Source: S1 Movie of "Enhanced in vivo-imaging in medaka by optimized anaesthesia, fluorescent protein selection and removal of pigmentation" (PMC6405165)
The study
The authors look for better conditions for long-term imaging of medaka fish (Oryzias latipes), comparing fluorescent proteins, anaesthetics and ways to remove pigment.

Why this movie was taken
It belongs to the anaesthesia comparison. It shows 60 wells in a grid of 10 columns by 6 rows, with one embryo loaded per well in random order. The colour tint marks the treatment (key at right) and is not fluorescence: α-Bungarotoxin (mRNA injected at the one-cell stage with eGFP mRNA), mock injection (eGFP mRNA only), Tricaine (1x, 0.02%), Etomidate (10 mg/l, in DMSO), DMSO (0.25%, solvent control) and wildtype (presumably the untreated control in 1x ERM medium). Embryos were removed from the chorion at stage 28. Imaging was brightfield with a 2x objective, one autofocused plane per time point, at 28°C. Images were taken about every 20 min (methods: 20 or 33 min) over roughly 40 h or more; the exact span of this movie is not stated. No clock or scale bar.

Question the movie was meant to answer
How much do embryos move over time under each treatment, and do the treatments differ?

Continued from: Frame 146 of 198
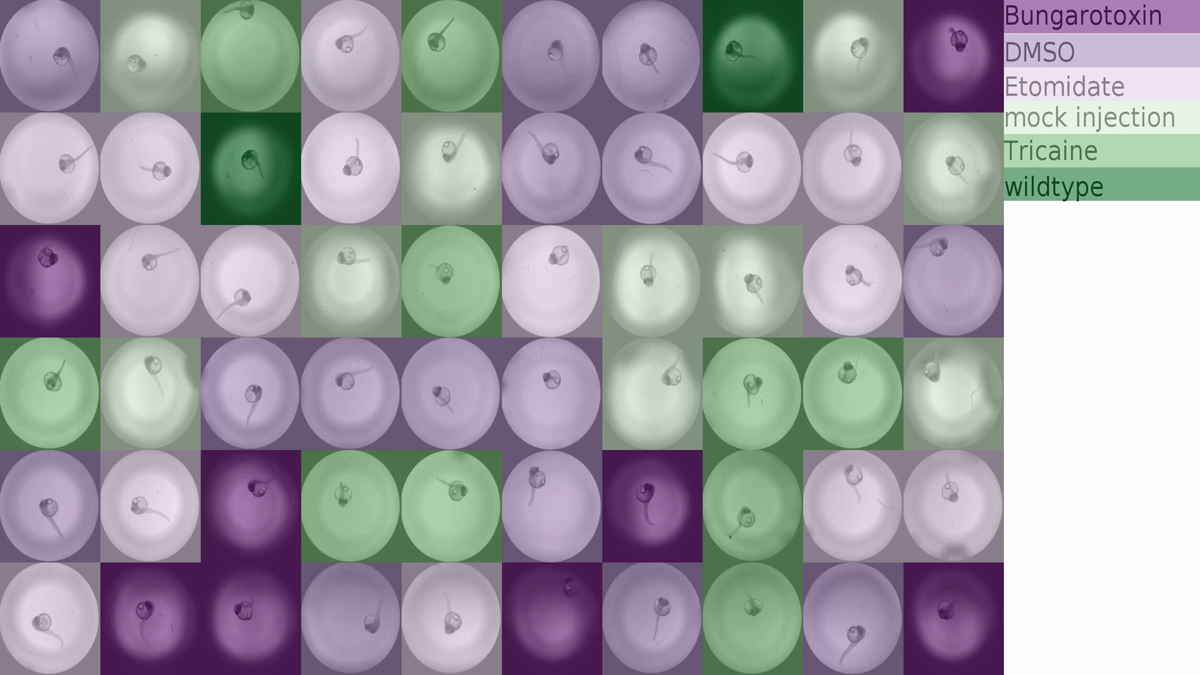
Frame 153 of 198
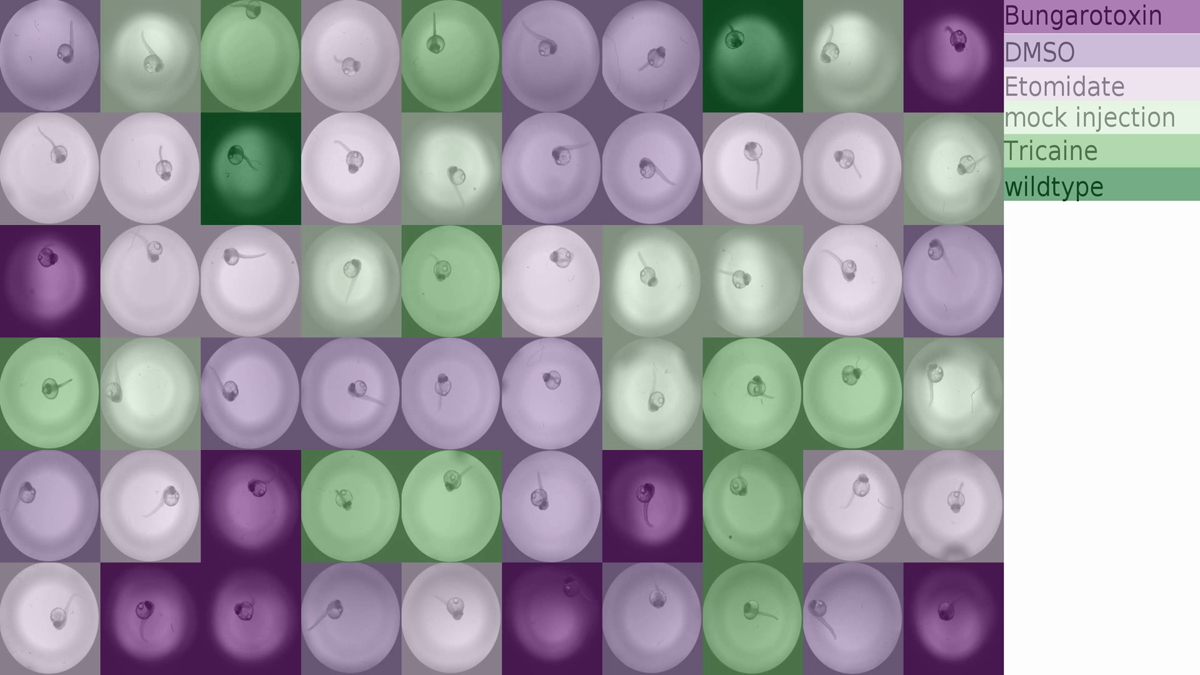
Tricaine has not stopped every embryo, but what remains is slow and ordered. One tricaine embryo continues around its well, from the lower part up one side and across the top to the other side. Several others swing the tail steadily one way with the yolk almost in place, some clockwise and some counterclockwise, so a shared tilt or flow is unlikely and each embryo seems to carry its own drive. Weak, sparse bends could add up this way; yolk-sac contractions would have to persist unusually late.

With muscle drive intact, jumps are larger and less predictable. One etomidate embryo sinks to the lower part and is near the top by the next image, and one wildtype shuttles from side to side. Yet another etomidate embryo and a mock-injected one also drift progressively to or along the wall, so ordered travel is not confined to tricaine.

All eight bungarotoxin embryos hold their places, so neuromuscular block still looks intact. Their stillness also argues against a nerve-independent yolk-sac drive, which the toxin should spare.

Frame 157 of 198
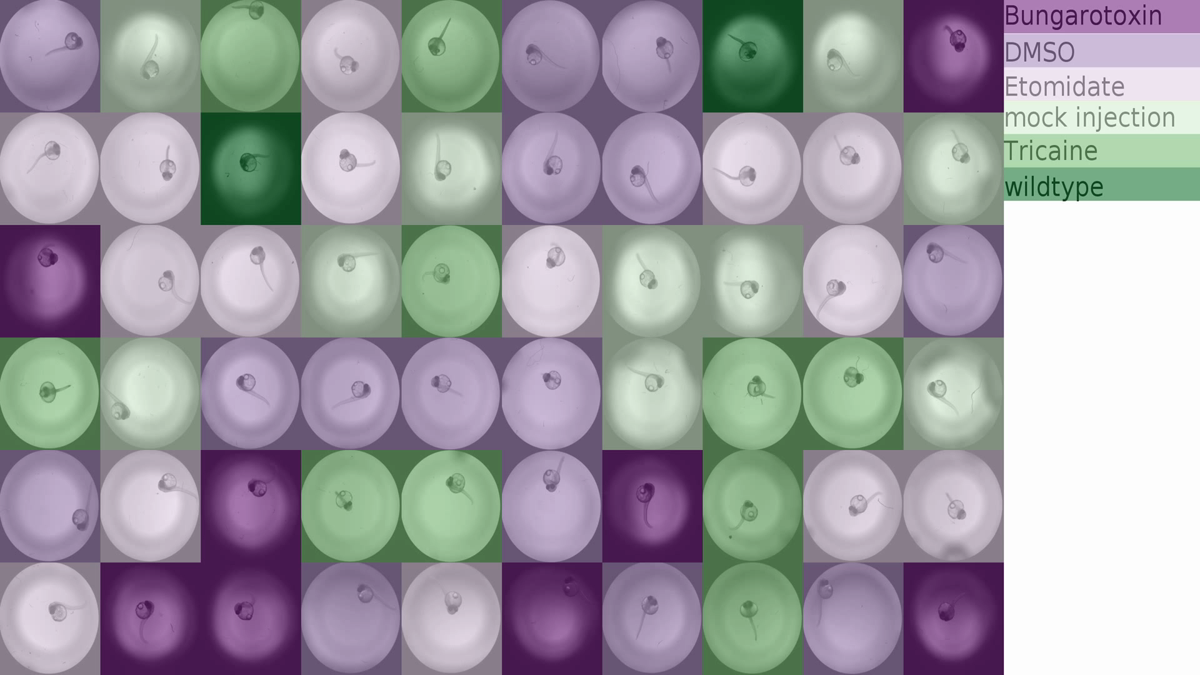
Tricaine still leaves slow rolling in some embryos, while muscle-driven bends probably reorient the untreated and etomidate embryos afresh between images. In one tricaine embryo the tail swings counterclockwise, from up through left to below, as the yolk sinks to the lower well; another in the bottom row turns clockwise almost in place. These opposite senses argue for a drive within each embryo rather than a shared current, probably weak one-sided bends, though late yolk-sac contractions are not excluded. Several other tricaine embryos hardly move.

One etomidate embryo, by contrast, flips its tail end for end repeatedly, and mock-injected embryos and both wildtypes keep changing heading. One DMSO embryo travels from the upper side down and across to the opposite wall, so the solvent leaves propulsion intact. The persistently quiet DMSO embryo shows no clear free tail, so poor leverage or delayed growth may explain its stillness.

All eight bungarotoxin embryos keep their place and posture, consistent with lasting receptor block.

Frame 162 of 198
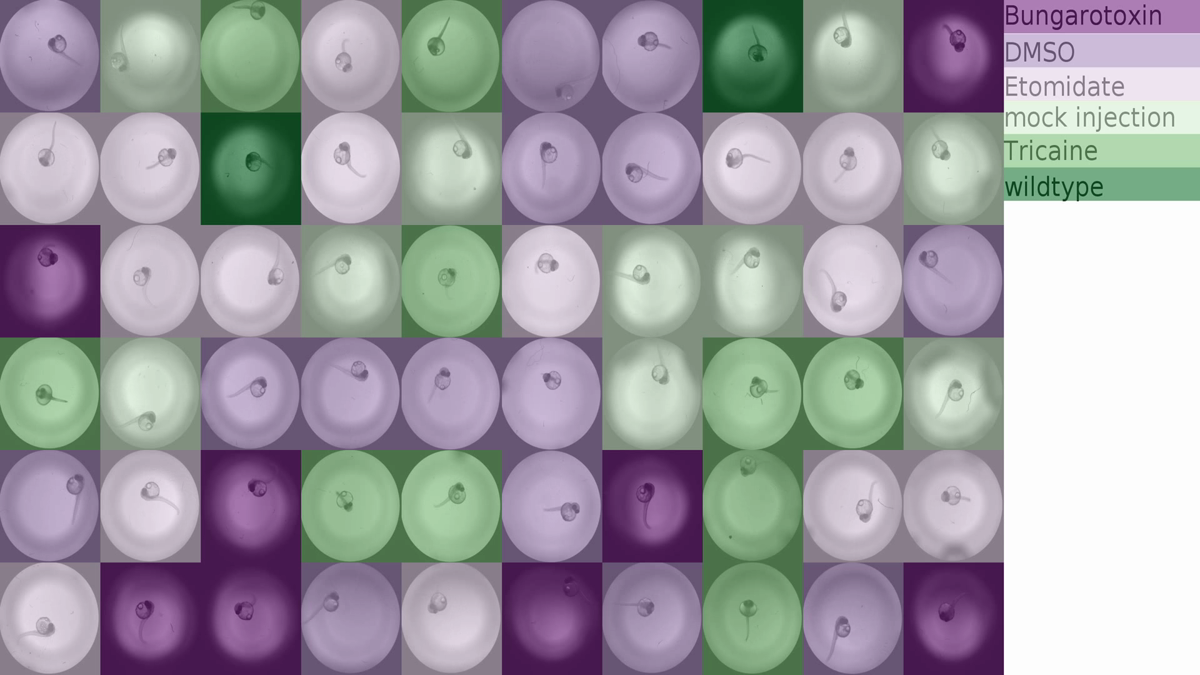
Tricaine still leaves some embryos with an orderly drive to move. The one that had sunk to the lower well goes up one side to the top wall, apparently beginning another circuit. Two others turn clockwise almost in place, one through most of a circle. Keeping one sense per embryo points to a lasting asymmetry, such as a curved tail or bends to one side. The circling embryo covers much of the climb between two consecutive images, however, so not all of this residual movement is slow; an occasional muscle bend probably helps. In zebrafish, embryos in 200 μg/ml tricaine, the same concentration as here, also begin to twitch [PMC4526548]. Several other tricaine embryos barely shift.

With the motor path open, order breaks down. One etomidate embryo points its tail left, down, left, up, then right. A mock-injected embryo jumps to the wall, then works back inward, and one DMSO embryo drops to the wall. Both wildtypes also reorient.

All eight bungarotoxin embryos keep place and posture, as lasting receptor block predicts, but one DMSO control is still just as quiet.

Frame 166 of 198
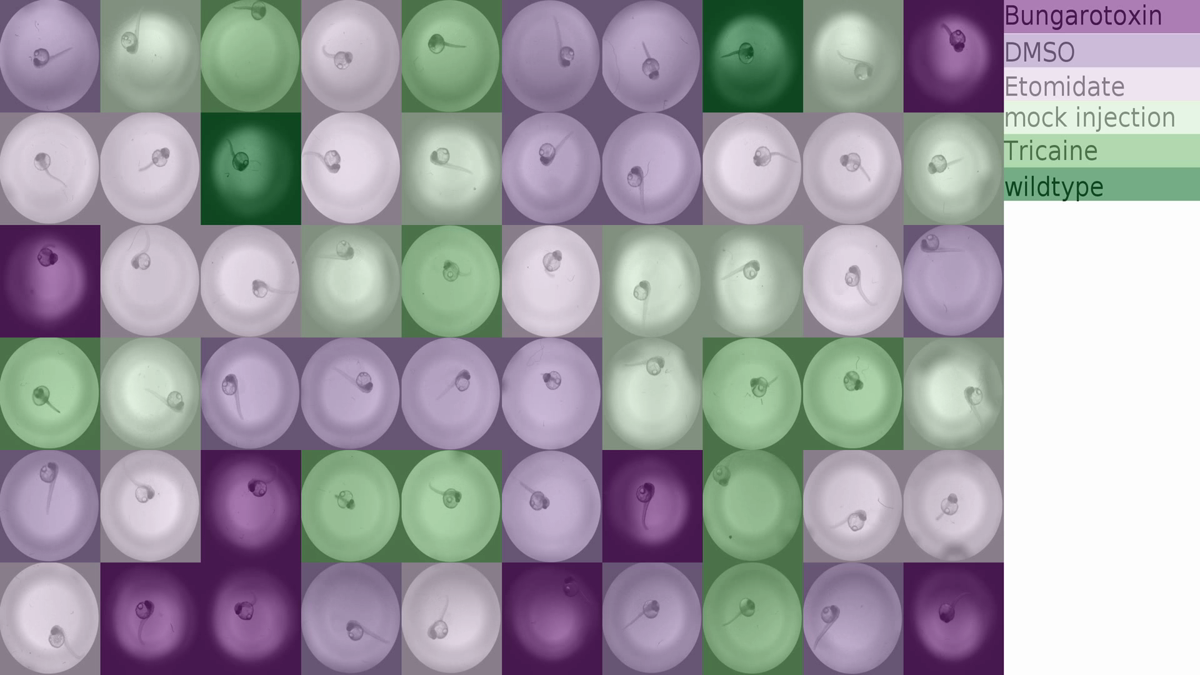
Tricaine-treated embryos still show ordered residual movement. One tail turns clockwise from down, through left and up, to the right while the yolk wanders only slightly; two others turn more gradually in the same sense. The circling embryo instead creeps counterclockwise along the top wall, without repeating its sudden climb. Sparse weak bends remain the likelier source, with late yolk-sac contractions not excluded. The other tricaine embryos stay nearly in place.

With muscle drive intact, heading changes unpredictably. One mock-injected embryo points its tail left, down, up-right, then down. An etomidate embryo visits the top wall and comes back inward, and one DMSO embryo leaves the bottom wall. Both wildtypes also reorient.

An etomidate embryo with little visible free tail turns repeatedly near one spot, so poor leverage alone may not explain the still DMSO embryo, as I suggested; weak motor development is another possibility. All eight bungarotoxin embryos stay put, consistent with lasting receptor block.

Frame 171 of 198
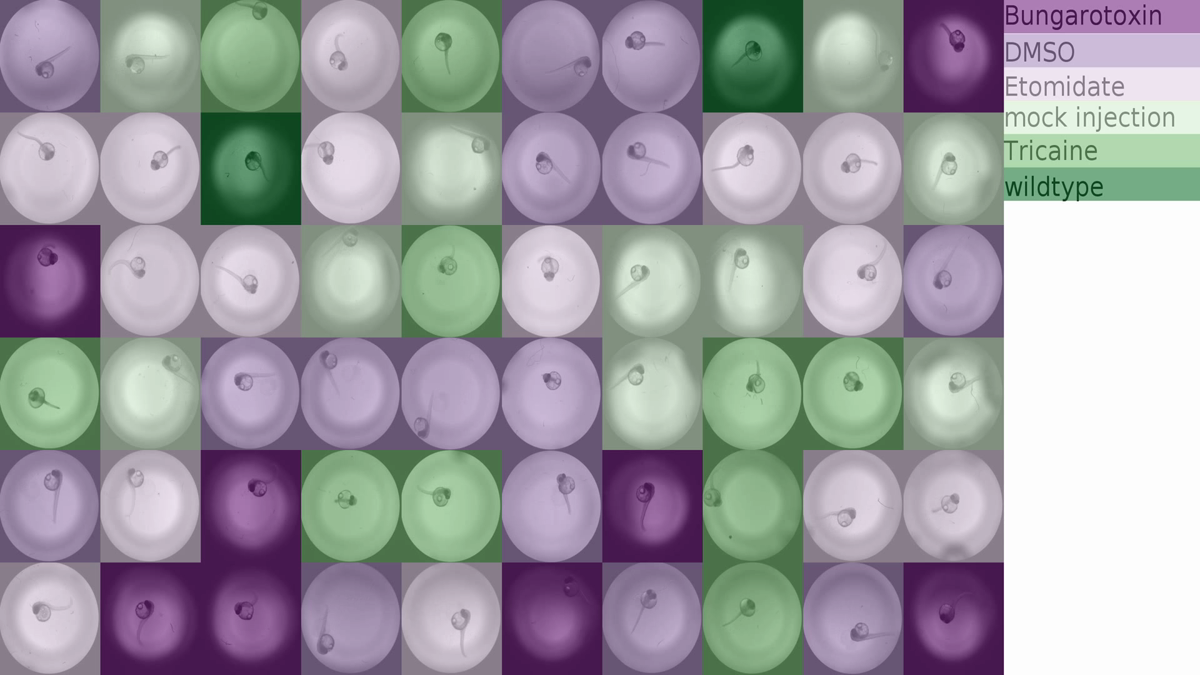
Tricaine-treated embryos still turn in an ordered way. One tail continues clockwise, from right to down; another embryo with a short visible tail turns clockwise through well over half a circle, from lower right through left to up. The circling embryo creeps counterclockwise down the side wall, and two others turn slightly counterclockwise.

All eight bungarotoxin embryos hold place and posture, although they should keep any nerve-independent yolk-sac contractions. That makes weak, one-sided bends escaping an incomplete sodium-channel block the more likely source of the steady turning, though these images cannot prove it.

Where muscle drive is intact, travel comes with abrupt changes of heading. One DMSO embryo crosses to the lower wall while its tail flips repeatedly, as strong bending would predict, and a mock-injected embryo reaches the upper wall by way of the side. Most etomidate embryos and both wildtypes also reorient, so etomidate still gives little immobilisation. One DMSO and one etomidate embryo remain nearly still.

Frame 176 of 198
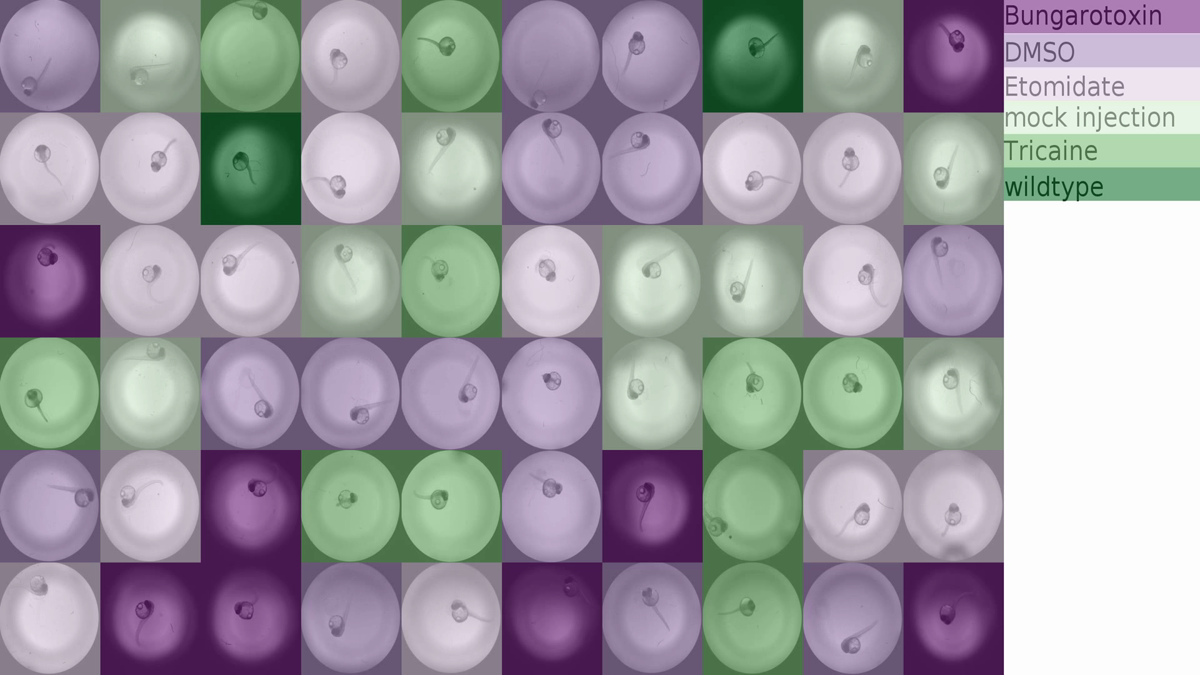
Tricaine-treated embryos keep turning in a consistent direction, so whatever drives them persists rather than firing once. The short-tailed one swings clockwise through most of another circle, and a second continues from tail-down to tail-left while its yolk stays almost in place. The wall-circling embryo creeps a little farther counterclockwise; most others barely move.

One DMSO embryo, however, also makes an orderly clockwise trip, from the upper side across the top and down to the lower well, while its tail changes heading. Direction alone therefore does not reveal the source: bending can produce ordered travel too, perhaps guided by the wall.

Its DMSO neighbours and several etomidate embryos cross their wells with abrupt reversals, as intact muscle drive predicts. A mock-injected embryo leaves the wall, and both wildtypes reorient. All eight bungarotoxin embryos hold their places, still consistent with neuromuscular block, but the quiet DMSO embryo does too.

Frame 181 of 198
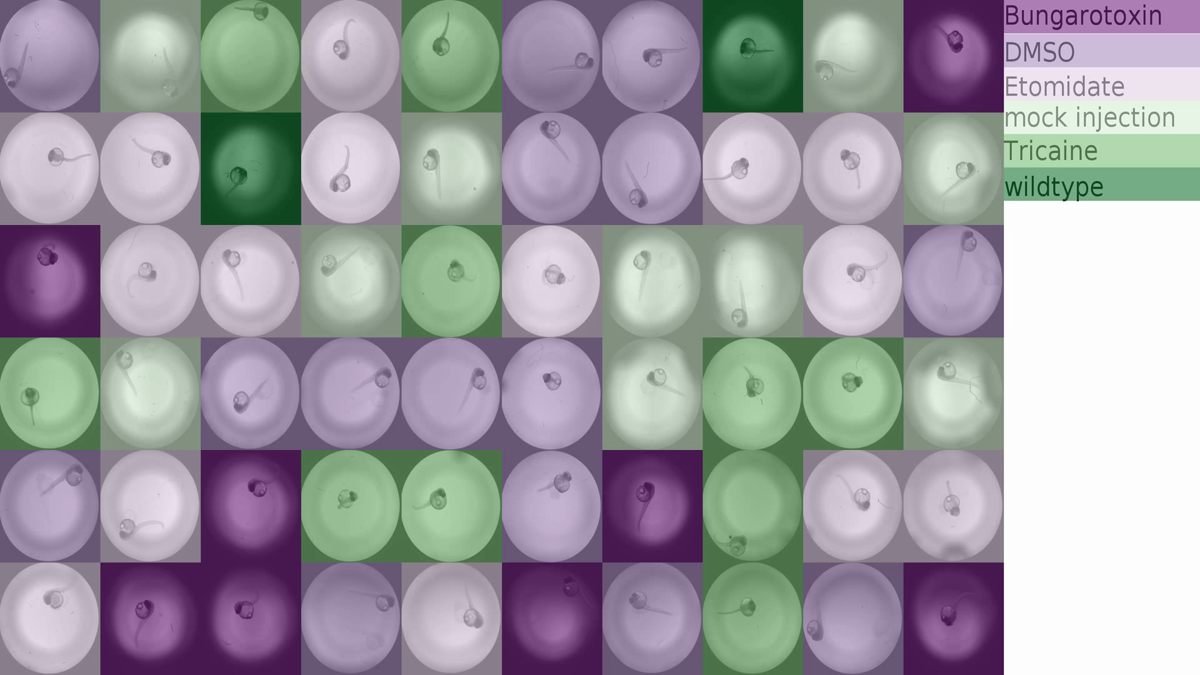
Sodium-channel block still leaves some tricaine embryos a residual drive, and it keeps its sense of turning. The short-tailed one turns clockwise through about half a circle, tail pointing from upper left through up to lower right. Another swings from tail-left to tail-up almost in place, and the wall-circling embryo creeps counterclockwise to the bottom of its well. The first tail looks curved, so one guess is that a lasting bend biases weak beats to one side; most other tricaine embryos barely move.

With muscle drive intact, one DMSO embryo travels clockwise from the bottom wall up one side, across the upper well and down the other. This again shows that orderly travel alone does not identify yolk-sac contraction. Other DMSO, mock-injected and etomidate embryos reverse heading abruptly, and both wildtypes reorient. A short-tailed etomidate embryo rocks back and forth rather than turning one way.

All eight bungarotoxin embryos keep place and posture, still consistent with receptor block; the quiet DMSO embryo also stays put.

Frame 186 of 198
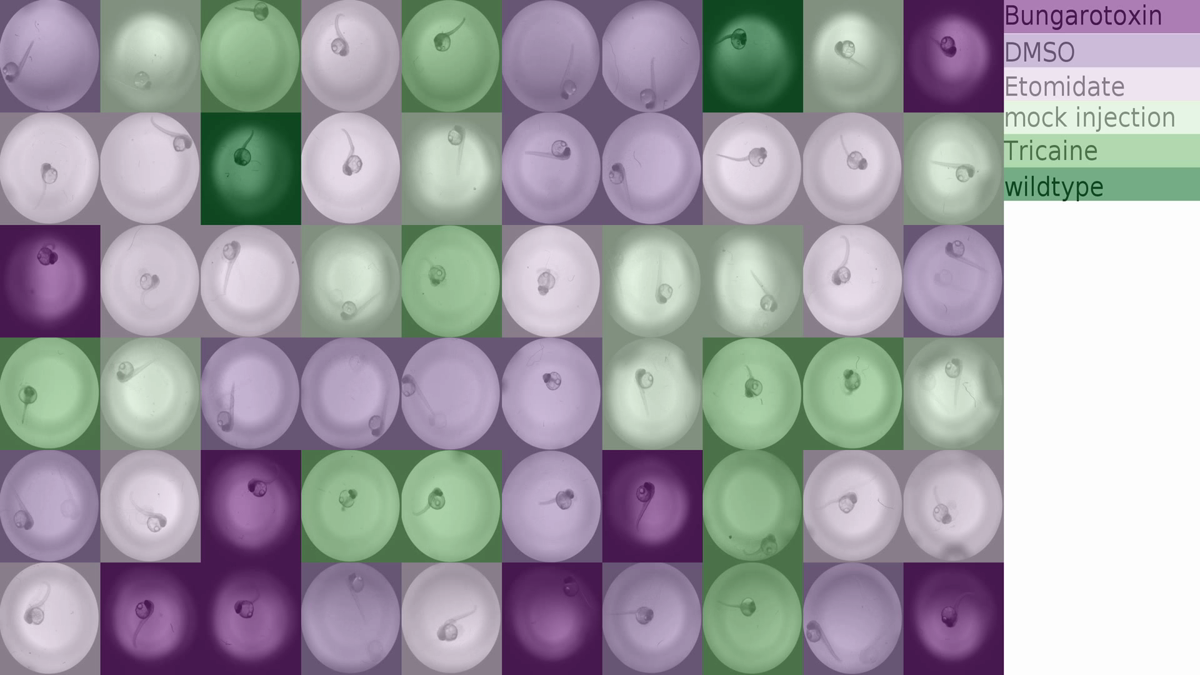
Tricaine leaves several embryos a residual drive while the rest stay close to still. The short-tailed embryo continues clockwise, its tail going from lower right to left and then upper left, but this time the yolk also drifts across the centre of the well. The tail is hard to see midway, so this embryo may tip as well as turn, perhaps rolled by weak one-sided bends. The wall-circling embryo creeps counterclockwise along the lower wall. A tricaine embryo that had rested for many images now also turns, about a quarter turn counterclockwise, so the block is not deepening.

Where muscle can respond, position and heading change on a much larger scale. One DMSO embryo travels from the upper right of its well through the lower part to the opposite wall, its tail reversing on the way, and a mock-injected embryo reaches the wall and then crosses the well. An etomidate embryo swings its tail from up to down and back, and both wildtypes reorient.

Seven bungarotoxin embryos keep their places. The eighth shifts by a fraction of a yolk's width between two images, its tail still pointing the same way, which fits a passive slip at least as well as a twitch. The quiet DMSO embryo remains the exception among controls.

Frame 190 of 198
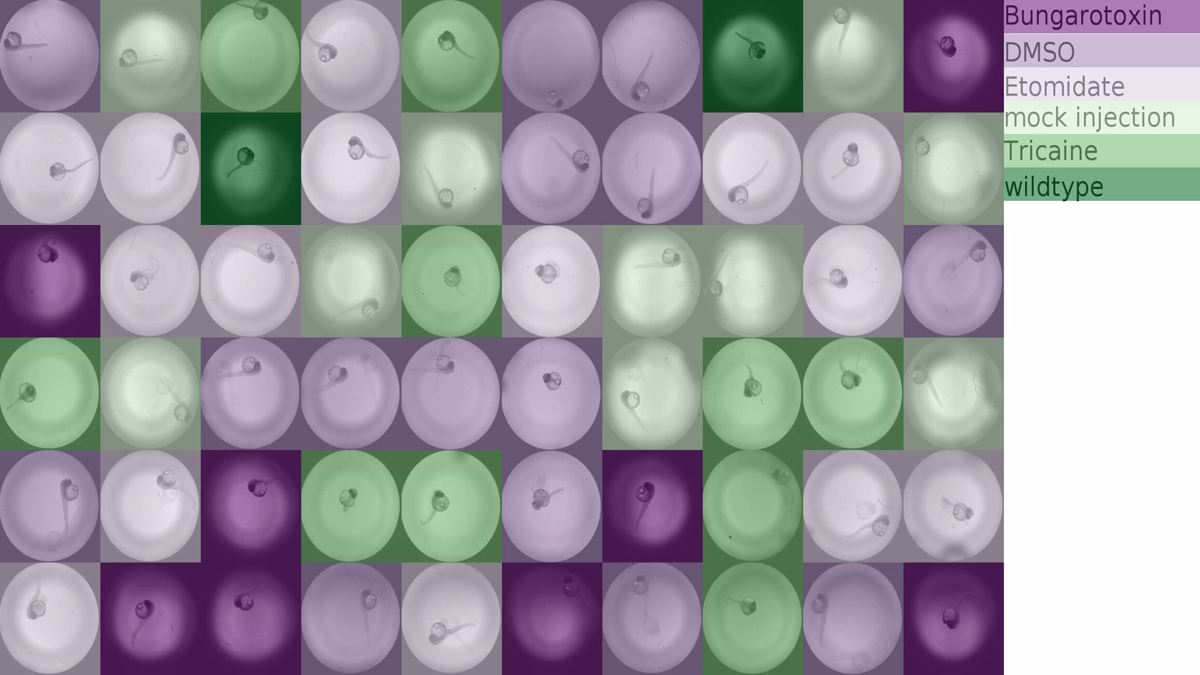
Sodium-channel block still leaves some tricaine embryos able to roll. The wall-circling embryo continues counterclockwise from the bottom of its well, up the side to the upper wall, advancing at every image. It now travels faster than its recent creep, so the residual drive is not simply fading. Another tricaine embryo swings its tail clockwise from upper right to lower right almost in place, and a third turns slightly the same way. Drive that is sustained, and even quickens, so long after somitogenesis fits weak one-sided bends better than yolk-sac contractions.

Intact muscle drive moves embryos much farther. One DMSO embryo alternates between the bottom and top of its well at successive images, ending near where it began, so net displacement would miss its activity. An etomidate embryo repeatedly reverses its tail, two mock-injected embryos reach opposite walls of their wells, and both wildtypes reorient.

The bungarotoxin embryos hold their places, except that one shifts by a fraction of a yolk's width between two images, tilting a little with its tail posture unchanged. A paralysed body slipping on the curved floor would look like this. The quiet DMSO embryo also stays put.

